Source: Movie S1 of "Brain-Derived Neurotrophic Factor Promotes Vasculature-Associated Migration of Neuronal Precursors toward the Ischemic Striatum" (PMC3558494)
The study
The authors block the left middle cerebral artery of adult male C57BL/6 mice for 1 h to cause a stroke mainly in the striatum. They then study how neuronal precursors (neuroblasts) born in the subventricular zone (SVZ) behave in the injured striatum, and what the growth factor BDNF and its receptors do there.

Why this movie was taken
It is part of the basic description of labelled cells in the ischemic striatum, and no drug is mentioned for it. Green: GFP from a virus (lentivirus or retrovirus) injected into the SVZ 3 to 7 days before the stroke, marking SVZ-derived cells. Red: dextran-Texas Red, injected into the heart just before the brain was removed, filling blood vessels. Single panel, labelled STRIATUM. Acute 250 µm sagittal slice, 2 to 3 weeks after the stroke, wide-field microscope, z-stacks every 30 s, 31–33 °C. The printed clock runs from 00:00:00 to 01:59:30. Scale bar 10 µm.

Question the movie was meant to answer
What do GFP-labelled SVZ-derived cells do over time in the injured striatum, and how are their position and any movement related to the blood vessels?

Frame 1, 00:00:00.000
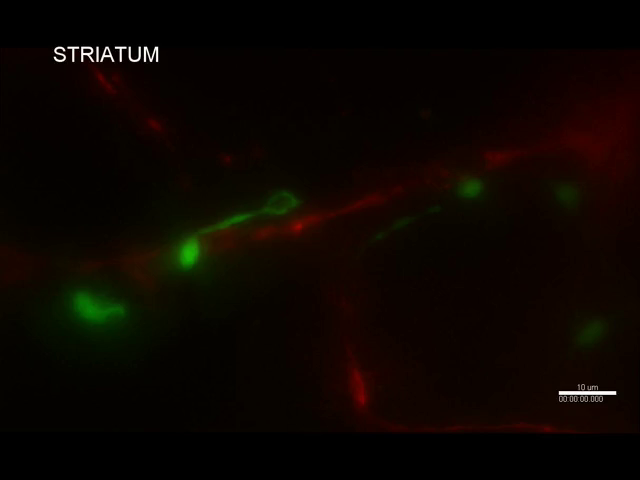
The injured striatum here contains two interacting parts: cells born in the SVZ, which carry virally delivered GFP, and blood vessels, whose lumens hold dextran-Texas Red. SVZ neuroblasts normally travel to the olfactory bulb, extending a leading process and then pulling the nucleus and soma forward in steps. After stroke, other work shows that some divert into the striatum, often along vessels. In the normal migratory stream, endothelial cells release BDNF, which favours the migratory phase, and astrocytes can trap it (PMC8583928). Blood flow has stopped in the slice, so a vessel can act here as a scaffold and signal source, but not through flow.

At the start, one GFP-positive cell has a compact, oval soma overlapping a vessel and a thin process of roughly 15 µm running nearly parallel to it. No trailing process is visible, so the cell is already strongly polarised, a form that fits a migrating neuroblast. The process ends in a hollow, loop-shaped expansion, perhaps a spread growth cone, although a second cell's thin cytoplasm around a dark nucleus could look similar. Another rounded cell and a thin process also lie near this vessel, while other labelled cells sit farther off. GFP marks origin, not neuronal identity. One frame cannot show whether any cell is moving, or which way; wide-field overlap also cannot prove vessel contact.

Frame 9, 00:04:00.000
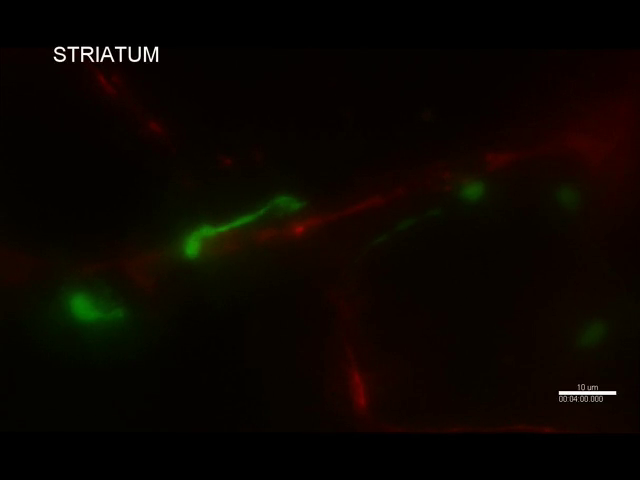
The vessel-associated GFP-positive cell has begun shifting its contents from the compact soma into its process, probably the start of a saltatory forward step. For about 2.5 min the soma stays oval and nearly in place. Over the next minute or so, it narrows while the base of the process thickens, leaving a bent, continuous body that runs into the process alongside the vessel. The rear has advanced only about 1 µm, so this is mainly a shape change, not yet full translocation.

At the far end, the hollow expansion flattens and its pointed tip reaches slightly farther, which fits a remodelling growth cone better than a second cell, though a focus change could contribute. In other migrating neuroblasts, microtubule motors pull the nucleus and centrosome forward while rear actomyosin contracts; similar forces are likely here, but neither they nor the nucleus is labelled. The other labelled cells stay essentially in place, so slice drift does not explain this change.

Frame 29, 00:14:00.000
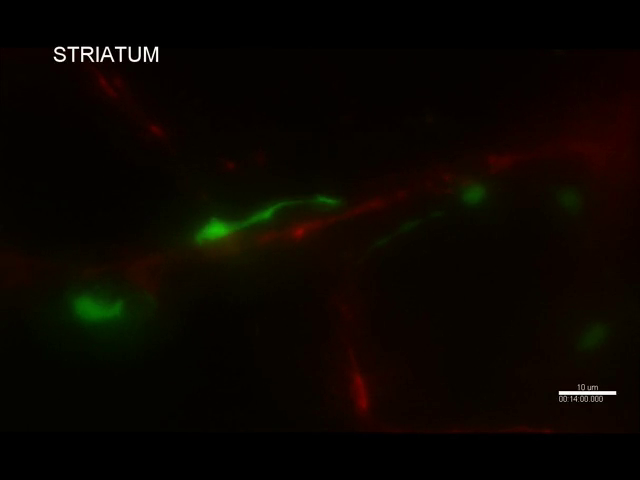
The vessel-associated cell completes a saltatory step, with leading-process growth coming before soma movement. Until about 12.5 min its soma stays almost anchored while the tip advances unevenly, gaining roughly 6 µm and tapering from its loop. This supports the growth-cone reading. The swelling at the process base persists and enlarges just ahead of the soma. In other migrating neuroblasts, such a swelling holds the centrosome before the nucleus enters, so the earlier shape change was probably preparation for this step.

Within the next 1.5 min, the soma moves about 4–5 µm forward and merges with the swelling, leaving a short tapered rear, as expected if rear actomyosin contraction and microtubule pulling move the nucleus. The path stays nearly parallel to the vessel, consistent with vascular guidance but not proof of adhesion.

The neighbouring cell behind it sends out a faint, arched protrusion that spreads and then fades, or leaves focus, without soma movement: probing without migration.

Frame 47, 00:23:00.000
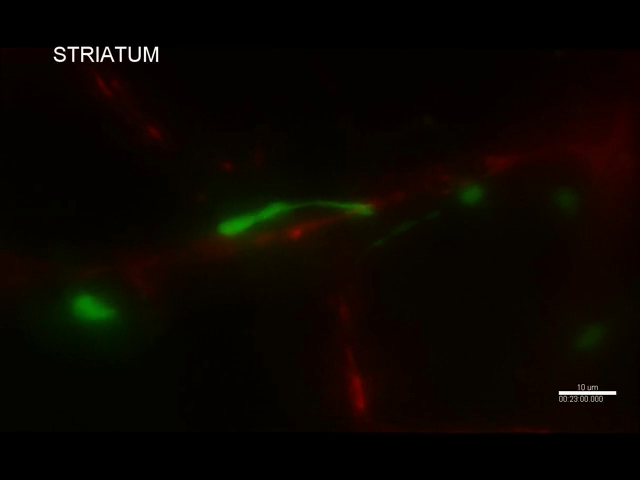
The SVZ-derived cell begins a second saltatory cycle, again extending its leading process before moving its soma. The growth cone gains about 5 µm by 18.5 min, opening into a fork or loop, then nearly stops where it overlaps the vessel signal. It narrows to one tapered tip by 23 min. This looks like exploration followed by consolidation, perhaps through adhesion to the vessel wall or its surrounding astrocytes, though the overlap may only be in projection.

Meanwhile the soma draws in its short tail and rounds up with little advance, while a fresh swelling thickens and shifts forward along the process. After about 20 min the soma elongates towards it, and by 23 min the two are joined by a broad bridge, the rear having advanced roughly 4 µm. A stable front could give the cell purchase for probable nuclear pulling and rear contraction.

The neighbouring cell becomes more compact but stays put, so slice drift cannot explain this advance.

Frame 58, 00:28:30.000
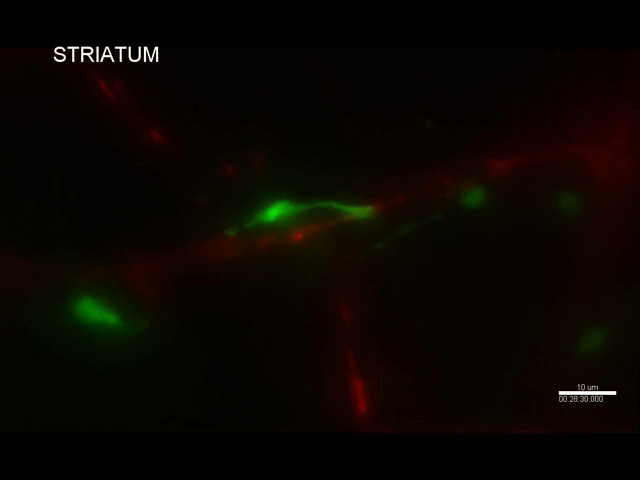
The SVZ-derived cell completes the second soma translocation, but its rear lags behind. Between 23 and about 26 min, most of the cytoplasm, probably with the nucleus, shifts roughly 6 µm into the swelling ahead, filling it to form one compact soma. With its slower beginning after 20 min, this step carries the soma about 11 µm, roughly twice the first. The back end gains only about 2 µm, stretching into a thin trailing process that ends in a small knob by 27.5 min. This suggests an adhesion near the vessel that has not yet released. Contraction behind the nucleus could squeeze contents forward while that attachment persists, although myosin is not visible.

The leading tip makes no net advance, so the soma catches up with a stationary front. Around 24–25 min the growth cone puts out a short side branch back along the vessel, then spreads into a wider, forked end, suggesting renewed exploration.

The neighbouring cell behind elongates slightly and again extends a faint, curved protrusion, but its soma does not migrate.

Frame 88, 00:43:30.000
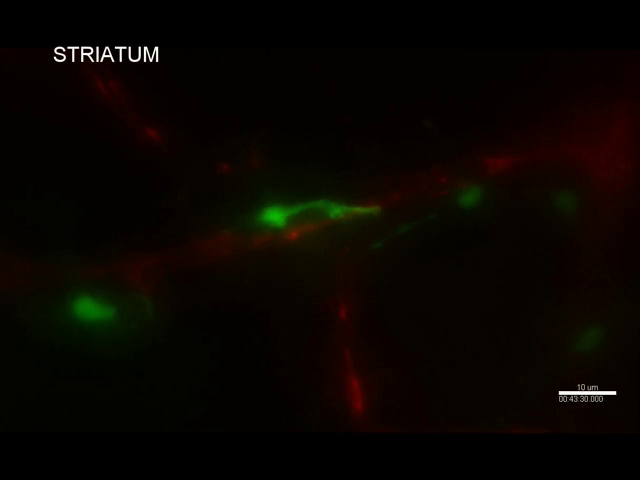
The SVZ-derived cell finishes its second step by pulling in its tail, then enters a long pause: the soma makes only about 1 µm of forward progress in 15 min, compared with about 5 and 11 µm in the two earlier steps. The trailing process has lost its end knob by 31 min and collapses mostly by 33.5 min, so the rear gains about 4–5 µm. This fits release of the suspected rear adhesion followed by retraction, probably actomyosin-driven, with cytoplasm returning to a soma that becomes compact by 38.5 min. Resting phases in which the soma stops while the leading process stays motile are a normal part of neuroblast migration (PMC7838331).

The leading process keeps exploring. Its end broadens at 31 min, then the shaft bends toward the vessel and the tip narrows along it, with only 1–2 µm net gain. From 38.5 min a small, partly hollow swelling appears roughly 10 µm ahead of the soma. It may be a new cytoplasmic dilation or a remodelling side branch; no nucleus has followed it. The soma also bulges slightly toward the vessel.

The neighbouring cell again extends a faint, arched protrusion without migrating.

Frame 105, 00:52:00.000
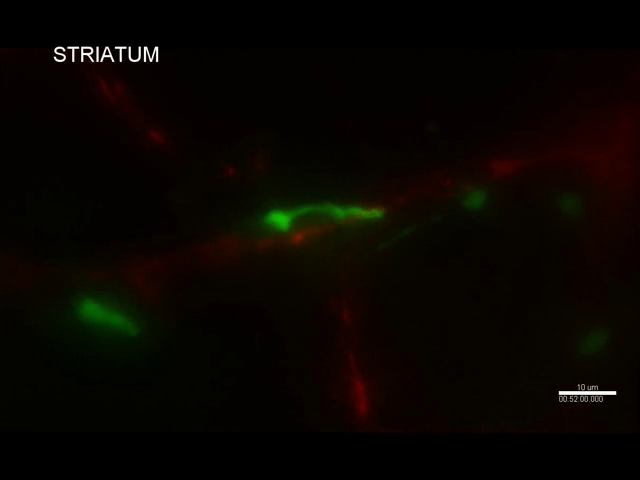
The neighbouring SVZ-derived cell, so far only probing, now becomes active. Until about 49 min it stays compact behind its faint, arched protrusion. By 50.5 min its body lengthens toward that region, and by 52 min it is a tapered bar whose front has advanced roughly 3 µm relative to the vessels, while its rear has hardly moved. Cytoplasm has probably flowed into the protrusion, perhaps preparing a soma step as in the first cell, although a change of tilt or focus could contribute. Its new axis angles away from the nearby vessel, so not every protrusion here follows a vessel.

The vessel-associated cell remains paused: the small shift of its soma is shared by the vessels and is slice drift. Its tip pulls back slightly near 48 min and recovers without net gain. The partly hollow swelling fills, re-forms and finally flattens as the distal process thickens into a blunter end along the vessel. This favours a remodelling branch or cytoplasmic dilation, with no evidence that the nucleus has entered it.

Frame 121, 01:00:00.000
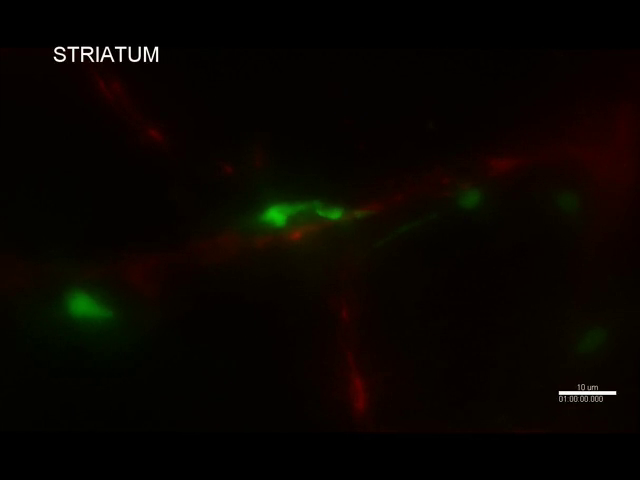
The neighbouring SVZ-derived cell abandons its advance. Within about 1.5 min its tapered front shortens sharply, and by 56 min it has retracted roughly 4–5 µm to leave a compact, wedge-shaped soma. Its rear then shifts 1 µm or so the other way, more than the slight slice drift. The earlier suggestion that this elongation prepared a soma step is therefore not supported: the protrusion probably failed to form a lasting adhesion, so contraction pulled its contents back. A tilt out of focus could exaggerate the shortening.

The vessel-associated cell still keeps its soma in place but redistributes material within its leading process. The proximal process thickens from about 54 min, while the distal part thins to a faint thread over the vessel. By 60 min a distinct, hooked swelling sits about 10 µm ahead of the soma, and the visible tip has drawn back 1–2 µm. Cytoplasm is probably pooling behind a weakening growth cone. This may prepare a third step, but no nuclear translocation is evident.

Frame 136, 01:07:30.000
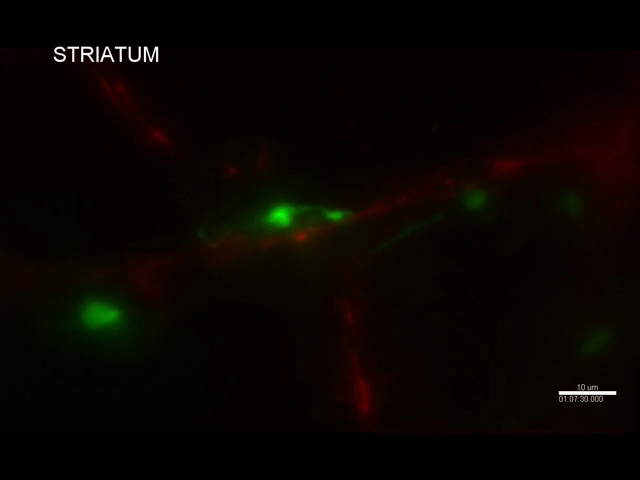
The vessel-associated SVZ-derived cell is losing its forward commitment and may be starting to change polarity. Its leading process first stays thick, but by about 64 min the shaft has thinned while the soma becomes compact and the hooked swelling rounds into a terminal knob. The thread beyond the knob then shortens, so the front retreats about 4 µm relative to the vessel, and the soma stays put. Cytoplasm has probably drained back into the soma and knob, so the suggested third step has not followed.

Between 66 and 67.5 min a faint, hooked process appears about 12–14 µm behind this soma, along the same vessel. It may be a trailing process with a growth cone, as when neuroblasts prepare to reverse. Its link to the soma is too faint to be certain, and another cell's process entering focus is possible.

The neighbouring cell draws its rear in by about 2 µm by 62.5 min and ends with a blunter front, with little net travel.

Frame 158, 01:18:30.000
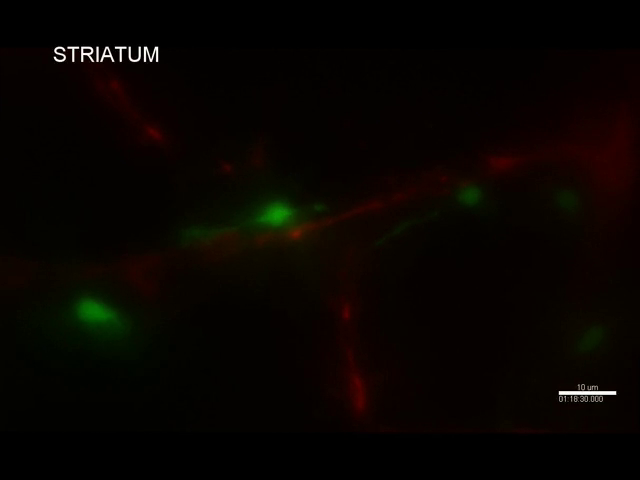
The vessel-associated SVZ-derived cell is reversing polarity: it dismantles its old leading process while building a new one at its former rear, along the same vessel. The terminal knob shrinks from about 69 min, its link to the soma fades to a faint thread, and by 78.5 min the remnant has retracted 2–3 µm towards the soma. Over the same minutes the hooked rear process fills with GFP. By 73 min a thin bridge joins it to the soma, which makes the earlier alternative of another cell's process less likely. It then becomes a broader tapered band, its tip reaching about 2 µm farther back.

The soma has not moved relative to the vessel, so this is process exchange, not yet reverse migration. Cytoplasm is probably redistributed between the poles, perhaps with the centrosome, which is unlabelled. Slight defocus exaggerates the fading but cannot explain opposite changes at the two ends.

The neighbouring cell tapers again, obliquely away from the vessel, without clear travel.

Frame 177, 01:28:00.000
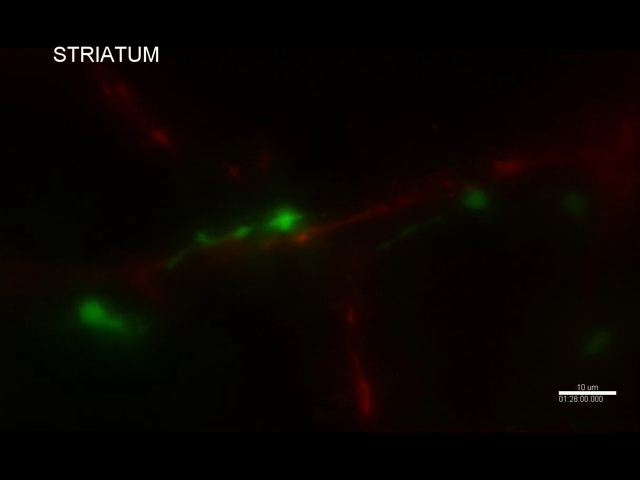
The vessel-associated SVZ-derived cell has now committed its growth to the former rear, completing the process exchange without yet moving its soma. The new leading process first lengthens quickly, its tip gaining roughly 6 µm by about 81.5 min and bending across the vessel signal. It then holds nearly still, while the last knob of the old process shrinks and merges with the soma or disappears. A continuous shaft now runs from the soma, confirming that the rear process belongs to this cell, though sharper focus adds to its clarity.

Around 25 min past the hour the shaft puts out a curled side branch, about 6–7 µm short of the tip, which soon condenses to a small knob, suggesting a trial direction being withdrawn. By 88 min a swelling has formed about 8 µm from the soma. It resembles the dilations that preceded both earlier steps, so it may hold the centrosome and prepare reverse translocation; the failed third step shows that it need not.

The neighbouring cell again extends a faint, spreading protrusion, without soma travel.

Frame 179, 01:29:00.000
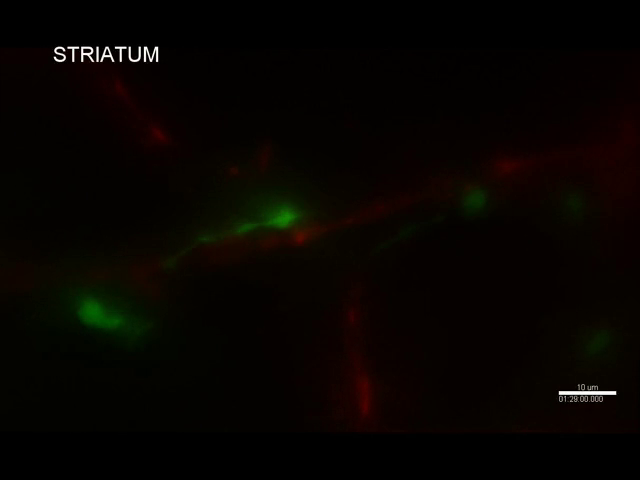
The reversing SVZ-derived cell may be joining its soma to the swelling in the new leading process, but over this single minute it has not begun to translocate. The swelling loses its bead-like outline and stretches back toward the soma, so a smooth, tapered shaft replaces the narrow neck between them. The soma keeps its place beside the vessel, and the tip holds its position. A similar bridge came before the second forward step, so cytoplasm may be flowing between soma and swelling ahead of nuclear movement. It could equally be draining back, as in the failed third step.

The small knob left by the side branch flattens into the shaft, consistent with the trial direction being withdrawn. Vessels and other cells also blur and dim, so a focus shift probably contributes to both changes, and the weaker GFP in the distal process is not evidence of retraction.

The neighbouring cell keeps its faint protrusion and does not travel.

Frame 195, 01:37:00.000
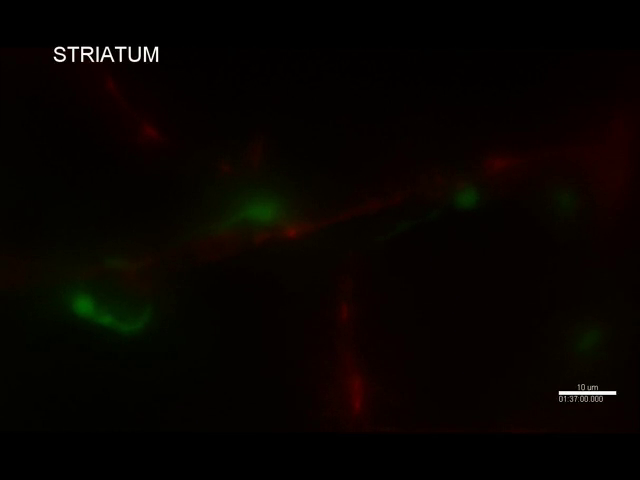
The SVZ-derived cell beside the vessel begins moving in its reversed direction, at first only by creeping. By about 90.5 min it stretches into a comet-like body that absorbs the swelling, and by 92 min its soma has advanced about 1 µm relative to the vessel. It then holds until about 95.5 min and gains roughly another 1 µm by 97 min. This favours forward flow over drainage, probably with the nucleus being pulled toward the swelling, but it is far smaller than the earlier forward steps of about 5 and 11 µm.

The shaft becomes too faint to follow, while its far end spreads into a hollow, fan-like patch that reappears about 5 µm farther along the vessel by 97 min. A roaming growth cone is likely. Defocus of this cell could hide the shaft and weakens both readings.

The neighbouring cell fills its faint protrusion into a thick, curved arm whose tip turns up toward the vessel, though sharper focus helps reveal it. Its compact soma stays put, so this remains probing, now with a more substantial process than before.

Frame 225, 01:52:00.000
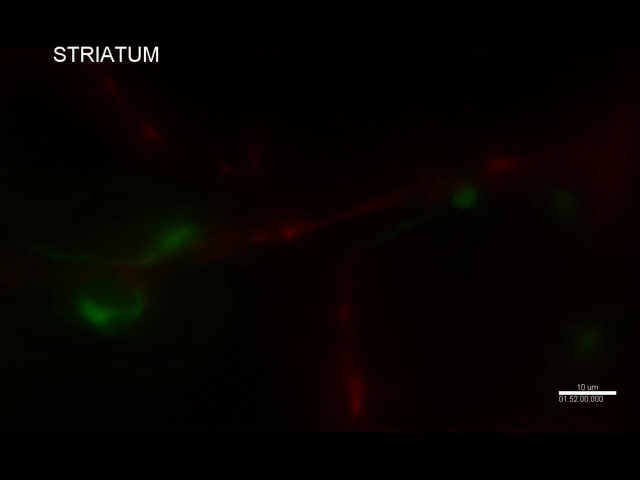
The SVZ-derived cell beside the vessel now truly migrates in reverse, carrying its soma about 15 µm along the vessel in 15 min. The soma is nearly still until about 99.5 min, while the shaft behind its growth cone thickens. It then stretches into that shaft, moves fastest between about 104.5 and 107 min (roughly 7 µm), and continues more slowly. The rear follows with little tail, so it probably detaches more readily than in the second forward step. The vessels barely shift, so drift is not the cause.

By 112 min a thin leading process runs about 20 µm ahead of the soma's front end, close to the vessel. This supports the roaming growth cone reading. The retreat now matches the roughly 17 µm gained in both forward steps, so the soma is back level with its starting point along the vessel. The vessel thus looks like a track usable both ways, without setting direction by itself.

The neighbouring cell curls its arm into a cup and shifts cytoplasm about 2 µm into it, while its rear moves only about 1 µm.

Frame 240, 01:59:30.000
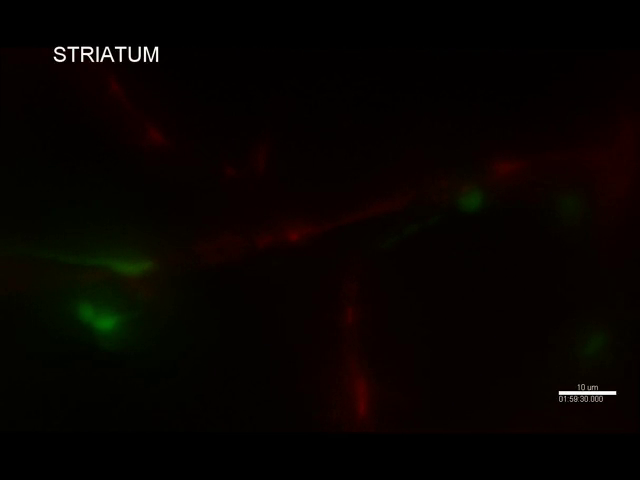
The SVZ-derived cell beside the vessel makes another saltatory step in reverse, carrying its soma about 10 µm farther relative to the vessels. Until about 115.5 min the soma draws in its tapered rear and rounds up almost in place. It then advances, fastest at 116–117 min (3–4 µm), slows, and stretches into a spindle aligned with its leading process. That process led the step: its end, a broad, faint growth cone, reaches the edge of the view by about 115 min, so further tip growth cannot be followed. Rear contraction and microtubule pulling on the nucleus probably drive the soma, as suggested for the earlier steps.

The soma follows the bend in its process and overlaps the vessel signal, strengthening the case for vascular guidance, though contact remains unproven. Reverse travel now totals about 28 µm, leaving the soma about 10 µm behind its starting point.

The neighbouring cell withdraws its curled arm by about 116 min and becomes two-lobed, bulging on the opposite side. Probably lacking a stable adhesion, it ends with little net travel: nearness to a vessel does not guarantee migration.

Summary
SVZ-derived cells in the injured striatum behave differently from one another. One polarised, neuroblast-like cell migrates beside a vessel by saltation: its leading process grows, a swelling forms ahead of the soma, then the soma follows. Two forward steps, of about 5 and 11 µm, end by about 28 min, for about 17 µm of travel in all relative to the vessel. The soma then pauses for about an hour while its process keeps remodelling, as in the stationary phase known for neuroblasts (PMC7838331). The old leading process begins to shrink at about 60 min, and from 66 min a new one grows from the former rear. Reverse soma movement begins near 90 min with a slow creep, is fastest at 104.5–107 and 116–117 min, and covers about 28 µm by 119.5 min, leaving the cell about 10 µm behind its start. Motor pulling and rear contraction probably drive the steps, but neither is labelled. A neighbouring cell repeatedly extends and withdraws protrusions, with little net travel. The remaining labelled cells stay in place.

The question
The movie answers this partly. It clearly shows that one SVZ-derived cell migrates in steps nearly parallel to a vessel, forward (0 to 28.5 min) and back (90 to 119.5 min), while the vessels drift by no more than about 2 µm. Its soma overlaps the vessel at the start and end, but during the pause (28.5 and 60 min) it lies about 4–5 µm from the dextran signal. Dextran fills the lumen, not the wall, and the view is wide-field, so contact and guidance are not proven. Nothing marks the SVZ or the lesion, so neither direction can be called toward the injury. The other cells, some also near vessels, do not travel (compare 0 and 119.5 min), so proximity is not sufficient. One migrating cell, without an uninjured comparison, cannot show how general this is.

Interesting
1. The migrating cell exchanges its processes before its soma reverses (60 to 90 min). Cultured cortical interneurons can reverse in a similar way, when the centrosome selects a new process from the soma region and the old one retracts (PMC10695954). The vessel may set the axis while another cue sets direction. I am confident of the order in this cell, not of the cause. Label the centrosome and apply local BDNF or a TrkB or p75NTR blocker.

2. A swelling does not commit the cell to a step: those before the forward steps were followed by the soma, but the hooked one at 60 min became a knob and shrank. Nuclear entry may need a stably anchored front. Moderately sure, since focus varied. Image nucleus, centrosome and adhesion proteins together, then perturb adhesion.

3. The neighbouring cell keeps probing without migrating. At about 10, 40 and 97–112 min its arched protrusions curve round much the same dark space, roughly 7 µm wide, beside the vessel. It may lack adhesion, be exploring or wrapping an unlabelled cell, be differentiating, or not be a neuroblast. I am sure of its poor travel, unsure why. Stain for doublecortin, NeuN, glial markers and all nuclei after imaging, and track more cells for longer.

